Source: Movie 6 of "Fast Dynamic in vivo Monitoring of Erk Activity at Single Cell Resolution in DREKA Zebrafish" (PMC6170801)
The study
The authors made a transgenic zebrafish line, DREKA, that expresses the kinase translocation reporter ERK-KTR-Clover under the ubiquitin promoter, and use it to follow Erk activity in single cells of living embryos, including around wounds and during drug treatment.

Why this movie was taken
It is one of a set of laser-wounding films made with different drugs or with DMSO as control. A DREKA embryo was treated from 26 hpf for 3 h with 10 µM TAK-733, a MEK1/2 inhibitor, then embedded in agarose containing the same drug. Muscle was wounded locally by laser illumination. Green is mClover, the reporter: it sits mainly in the nucleus when Erk is inactive and mainly in the cytoplasm when Erk is active. Single view, confocal, 40x objective. The printed clock runs from 0 to about 15 min; its offset from wounding is not stated, and no label marks the wound. Scale bar 25 µm.

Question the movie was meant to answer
With TAK-733 present, does the reporter's distribution between nucleus and cytoplasm in muscle cells change after a laser wound, or not?

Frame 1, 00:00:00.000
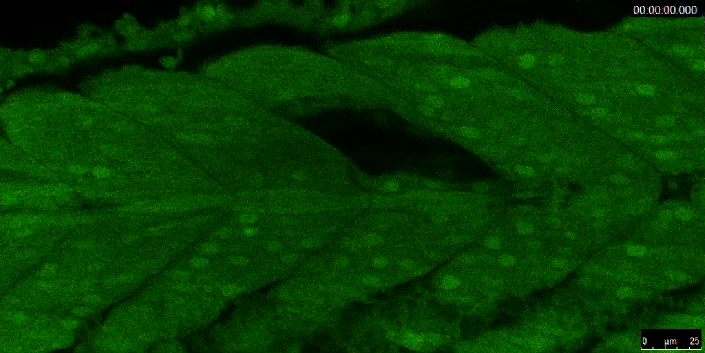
The tissue is trunk or tail muscle of a roughly 29 hpf embryo: chevron-shaped myotomes, each packed with elongated fibres anchored at the myosepta that appear as thin dark boundaries. Every cell should carry ERK-KTR-Clover. Active Erk phosphorylates the reporter, which blocks its nuclear import and favours export; when Erk is quiet, dephosphorylated reporter accumulates in the nucleus. Shuttling takes minutes, so nuclear-to-cytoplasmic ratio tracks kinase activity without new protein synthesis. Wounds are known to activate Erk in nearby muscle (PMC7615346), and TAK-733 should prevent this by blocking MEK1/2, the kinases directly upstream. The film tests whether that block holds in injured muscle.

One myotome has a spindle-shaped gap running between its septa, almost empty of reporter. This is probably the laser wound, where fibres have ruptured and lost their Clover; the sister films show the same shape. A few faint rounded bodies inside it are probably nuclei of the ruptured fibres that still hold some reporter. Around it, neighbouring myotomes look intact, and many oval nuclei, including those bordering the gap, hold about 1.2 to 1.6 times the reporter of their sarcoplasm, so Erk is low there. That fits MEK inhibition but does not prove it, because uninjured muscle at 48 hpf also shows no Erk activity (PMC7615346). With no pre-wound frame, this is the baseline: if the block fails, these nuclei should dim relative to their cytoplasm.

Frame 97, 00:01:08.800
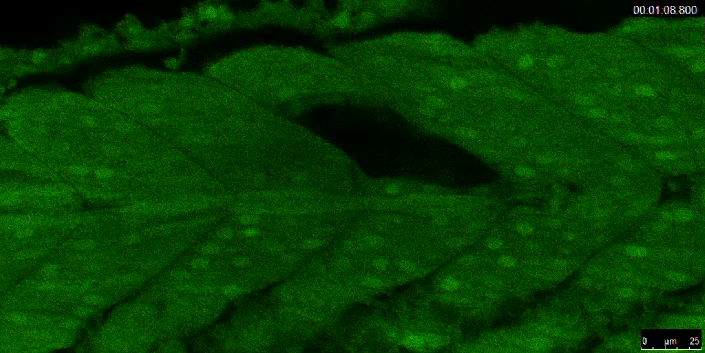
Erk stays low in the surviving muscle around the gap through this first minute. The nucleus in the thin strip of tissue just below the gap, those along its opposite flank and those in more distant myotomes all remain brighter than their sarcoplasm. This fits MEK1/2 still being blocked by TAK-733, but it is weak evidence so far: in the DMSO film of this set, nuclei near the wound have barely begun to lose reporter at this clock time and are clearly depleted only from about one and a half minutes.

The gap does not refill with reporter. It widens instead, by about 8% in area, as residual signal along its lower and upper edges fades. The faint rounded bodies inside it dim too, and a second nucleus in the strip, right at the lower edge, fades along with the tissue around it. Because nucleus and sarcoplasm go together there, this is loss of reporter from damaged fibre rather than export by Erk. Probably soluble Clover is still escaping from ruptured fibres, or their remnants are retracting. The surviving fibres beside them keep their reporter, so they are presumably sealed off from the damaged space.

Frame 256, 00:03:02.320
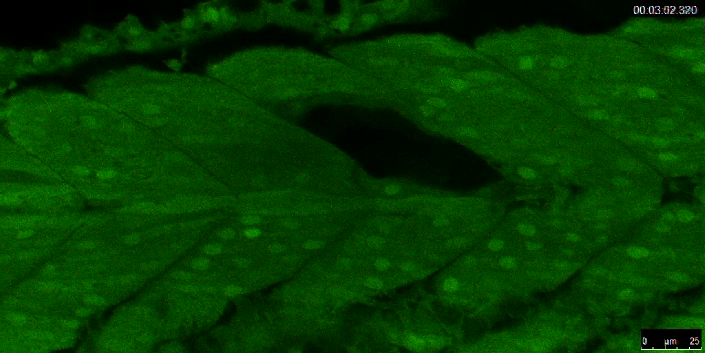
Erk remains low in the muscle beside the wound at three minutes. Nuclei just beyond the tapered end of the gap and across the horizontal midline keep their excess of reporter, with no dimming that begins at the wound and spreads outward. The nucleus in the strip below the gap eases only slightly, from about 1.6 to 1.5 times its sarcoplasm. The sarcoplasm hardly dims, so bleaching is negligible so far. The timing now makes the result telling: in the DMSO film of this set, nuclei within 40 µm of the wound have dropped to about 0.6 times their sarcoplasm by three minutes and stand out as dark ovals. Nothing like that happens here, which supports a working MEK1/2 block.

The gap goes on widening along its lower margin, mostly in the first half of this interval, and is now about 14% larger than at the start. The small nucleus that sat at that margin is gone together with its strip of sarcoplasm, and the rounded bodies inside the gap have faded almost to the level of the haze around them. Ruptured fibres are probably still losing Clover or retracting, while the surrounding myotomes keep their shape.

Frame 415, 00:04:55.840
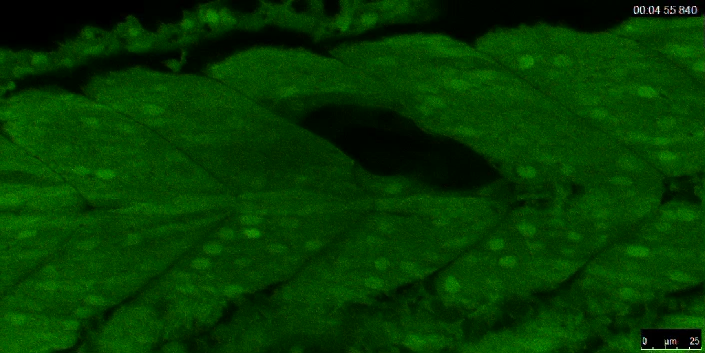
Erk shows no wound-centred activation by nearly five minutes, which fits MEK1/2 still being held off by TAK-733. The nucleus just beyond the tapered end of the gap keeps its excess of reporter over the sarcoplasm, as do most nuclei across the horizontal midline and in the next myotome. Two places near the wound are less clear: the nucleus in the strip below the gap and one along the opposite flank slowly lose contrast. That is the direction reporter export would take, but the strip nucleus still holds well over 1.4 times its sarcoplasm, and its outline softens as it dims, so movement of the tissue out of focus is the likelier cause. In the DMSO film nearby nuclei are already at about half their sarcoplasm by this time. If these two keep fading, a weak local escape of Erk would need reconsidering.

The gap stops widening. Its lower margin begins to come back instead, by 1 to 2 µm, so the strip of tissue there is starting to relax or swell into the space or to tilt through the focal plane. A small round dark spot appears in the haze near the upper margin.

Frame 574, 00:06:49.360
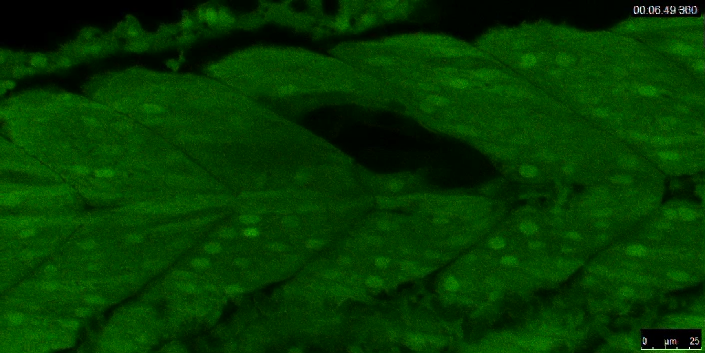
Erk stays quiet in most of the wounded muscle through nearly seven minutes. The nucleus just beyond the tapered end, about 10 µm from the damage, still holds about 1.6 times the reporter of its sarcoplasm, and nuclei in distant myotomes are unchanged. The strip nucleus below the gap does keep fading, to just under 1.4 times its sarcoplasm, and the nearest flank nucleus falls alongside it. Their outlines blur as they dim, while the equally exposed nucleus at the tapered end stays sharp, so these two are probably sinking out of focus with the deforming margin; a weak local Erk response cannot be ruled out. Neither nucleus falls below its sarcoplasm, as every responding fibre near the wound does by now in the DMSO film. The simplest reading is that MEK1/2 remains blocked and a wound signal is not being relayed to Erk in most fibres.

The strip of tissue under the gap now bulges visibly into it, its margin some 3 µm further in than at three minutes, although the gap as a whole hardly shrinks. Whether living fibre is relaxing into the space or another depth is coming into view cannot be told from one plane.

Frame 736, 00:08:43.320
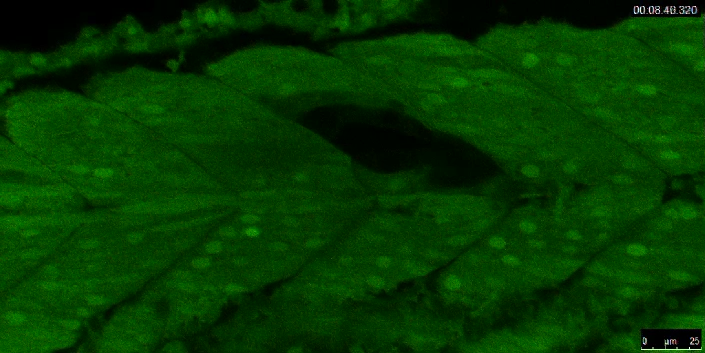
Erk still shows no coordinated response to the wound at nearly nine minutes. The nucleus just beyond the tapered end of the gap keeps its clear excess of reporter, and a fainter neighbour slightly farther along has become easier to see, rising from about 1.3 to 1.4 times its sarcoplasm since the start. The strip nucleus below the gap drops a little further, to about 1.35, blurring as before. Nuclei two myotomes away hold their contrast. Reporter export has therefore had several more minutes to appear in cells near the damage and has not appeared as a shared change. In the DMSO film, nuclei near the wound are at their lowest around now, at less than half their sarcoplasm, so these fibres would have been expected to respond without the drug.

The strip continues to bulge into the gap as a rounded lobe of faintly labelled tissue, leaving a notch of empty space between it and the tapered end. Surviving fibres lose no reporter into the gap, so damage is not visibly spreading, and a bulge on one side is not closure.

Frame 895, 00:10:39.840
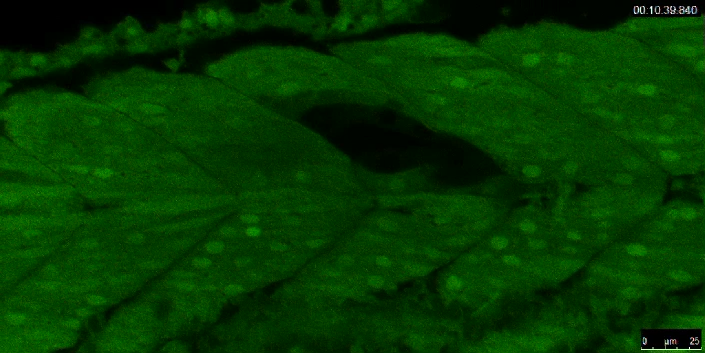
Erk remains inactive in most muscle beside the wound past ten and a half minutes, with no sign of a delayed general response. The nucleus just beyond the tapered end of the gap and its fainter neighbour keep their excess reporter. In the myotome next to the wound, across the septum, a nucleus near the horizontal midline stands out slightly more than before. The strip nucleus is the exception: it has sunk steadily to under 1.3 times its sarcoplasm, and the nearest flank nucleus is fading too. A slow leak through the MEK1/2 block could do this, but it should then affect the tapered-end nucleus as well, and it does not. Both fading nuclei are also blurring, and sarcoplasm around them does not brighten, so loss of focus or of reporter from a partly damaged fibre is more likely.

The lobe of strip tissue under the gap creeps a little further inward. The gap stays open with nearly the same area, because its opposite, upper edge recedes slightly. Inside it, round dark spots now stand out against a faint haze.

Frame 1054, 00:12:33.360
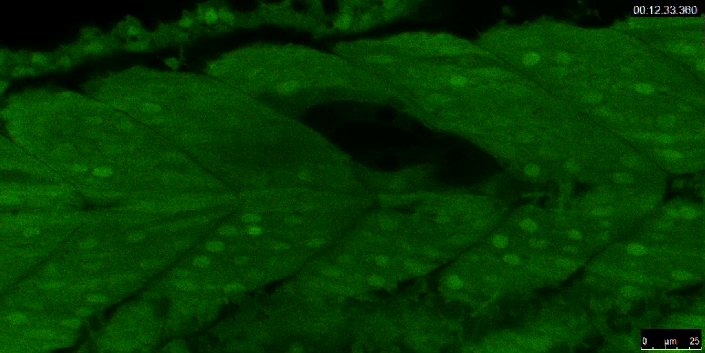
Erk stays inactive in most surrounding fibres at twelve and a half minutes, so the MEK1/2 block still appears to hold. The nucleus just beyond the tapered end of the gap keeps its excess reporter, and one bordering the opposite, dorsal end stands out slightly more clearly than before. The strip nucleus has faded to little more than 1.2 times its sarcoplasm and the nearest flank nucleus to about 1.1, both with soft outlines. A wound signal reaching Erk should shift reporter outward in several neighbouring fibres together, and equally close nuclei do not follow these two.

The damaged space neither closes nor enlarges overall, although the lobe along its lower margin remains. A very faint haze fills part of it and outlines several rounder, darker spots, present throughout this interval. One lies where a rounded body brighter than the haze sat at the start, so these are probably nuclei of the ruptured fibres, which have emptied of reporter after their membranes broke, seen against remaining debris. Similar dark spots appear in the wounds of the DMSO and trametinib films, so their emptying need not involve Erk. Fluid-filled pockets remain possible without a nuclear marker.

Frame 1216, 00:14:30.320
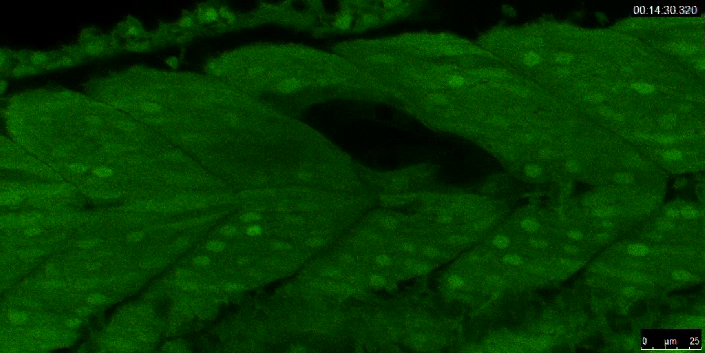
Erk remains inactive in most muscle around the damage at fourteen and a half minutes, with no coordinated wound response. The nucleus just beyond the tapered end of the gap, its fainter neighbour and the one bordering the dorsal end all keep their excess reporter, as do nuclei several myotomes away. The nucleus across the adjacent septum also still holds about 1.3 times the reporter of its sarcoplasm. The strip nucleus and the nearest flank nucleus have stopped falling and remain faintly brighter than their sarcoplasm, at about 1.2 and 1.1. Slight Erk activation in those two fibres cannot be excluded, but they have blurred as well as dimmed.

The simplest reading is that TAK-733 keeps MEK1/2 from passing the wound signal to Erk. The DMSO film shows what the drug removes: nuclei lose reporter near the wound first and farther out later, then partly regain it by this time. A brief response before the clock started would still be missed.

The damaged space keeps its area, and the lobe on its lower margin has come about 6 µm inward since three minutes. Any true closure is slower than this recording.

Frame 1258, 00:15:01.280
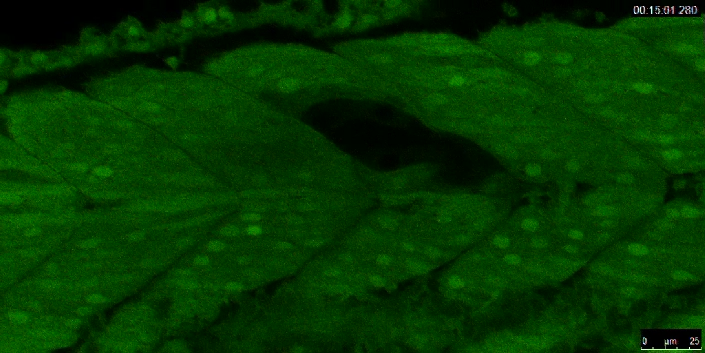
Erk activity does not visibly change in the surviving muscle over these last thirty seconds. The nucleus just beyond the tapered end of the damaged space, its fainter neighbour and the nucleus bordering the dorsal end still hold more reporter than their sarcoplasm, as do nuclei several myotomes away.

For most fibres the reporter's distribution therefore stays essentially as it was when the clock started, which is what continued MEK1/2 inhibition by TAK-733 predicts. The exceptions are a few nuclei right at the edge of the gap, chiefly the strip nucleus and the nearest flank nuclei, which have lost much of their excess while also blurring; none has fallen below its sarcoplasm. Against the DMSO film, in which nuclei near the wound drop to half their sarcoplasm or less, any Erk response left here is at most weak and local.

The damaged space neither closes nor spreads during these seconds, and the lobe along its lower margin stays in place.

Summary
ERK-KTR-Clover reports Erk activity by moving between compartments: phosphorylation by active Erk drives it out of the nucleus, while quiet Erk lets it accumulate there. TAK-733 blocks MEK1/2, directly upstream, so a wound signal should not reach Erk. From 0 min, one myotome contains a spindle-shaped gap, probably the laser wound, while surrounding muscle nuclei already hold about 1.2 to 1.6 times the reporter of their sarcoplasm. Most keep it to 15 min: the nucleus beyond the gap's tapered end stays near 1.6, and the dorsal one becomes slightly clearer. The strip nucleus fades steadily from about 1.6 to 1.2 and the nearest flank nuclei to about 1.1, blurring as they do, so movement out of focus is likelier than local Erk activation.

The gap widens by about 14% in the first two to three minutes. From about 3:30 its ventral margin then bulges slowly back inward, by about 6 µm at 14 min, while total area changes little.

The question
No coordinated wound response is visible: the reporter does not shift from nucleus to cytoplasm across the muscle cells near the gap. Among clear nuclei 15 to 50 µm from it the median ratio is 1.32 at the start and 1.34 at the end. No tracked nucleus falls below its sarcoplasm.

The DMSO film of the same set shows that this muscle normally responds. There, nuclei near the wound start about equal to their sarcoplasm, fall to about 0.6 by 3 min and below 0.5 by 7 min; farther ones follow later and less deeply, and all partly recover. The trametinib film, with another MEK1/2 inhibitor, shows no such loss. The result therefore fits MEK1/2 inhibition well. Limits remain: one embryo per film here, no pre-wound frame, an unstated wounding time, and a fall in contrast that is commoner right beside the gap (4 of 8 clear nuclei within 12 µm, against 5 of 66 farther away), so weak export in a few fibres cannot be excluded.

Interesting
First, the gap's ventral margin clears by 3:02, then regains faint reporter and bulges inward, plainly by 8:43. Surviving tissue may be relaxing or swelling into the space, or another focal plane may be entering view. I am fairly sure of the change, unsure of its cause. Z-stacks with a membrane marker would separate these.

Second, the damage stays largely within one myotome, its long sides following the septa. Myosepta may limit the spread of injury, or the laser may simply have targeted that area. I am fairly sure of the pattern, not of the mechanism. Wounds placed across a septum, with a dye for leaky membranes, would test it.

Third, rounded bodies inside the gap start brighter than the haze around them, fade by 3 min, and from about 5 min round spots darker than the haze appear, one at about the same site. They are probably nuclei of ruptured fibres that hold their reporter briefly and then empty. Leakage through broken nuclear membranes or export could both do this, though similar bodies in the DMSO and trametinib wounds argue against a need for Erk. I am moderately confident. A nuclear marker and a dye for leaky membranes would decide.

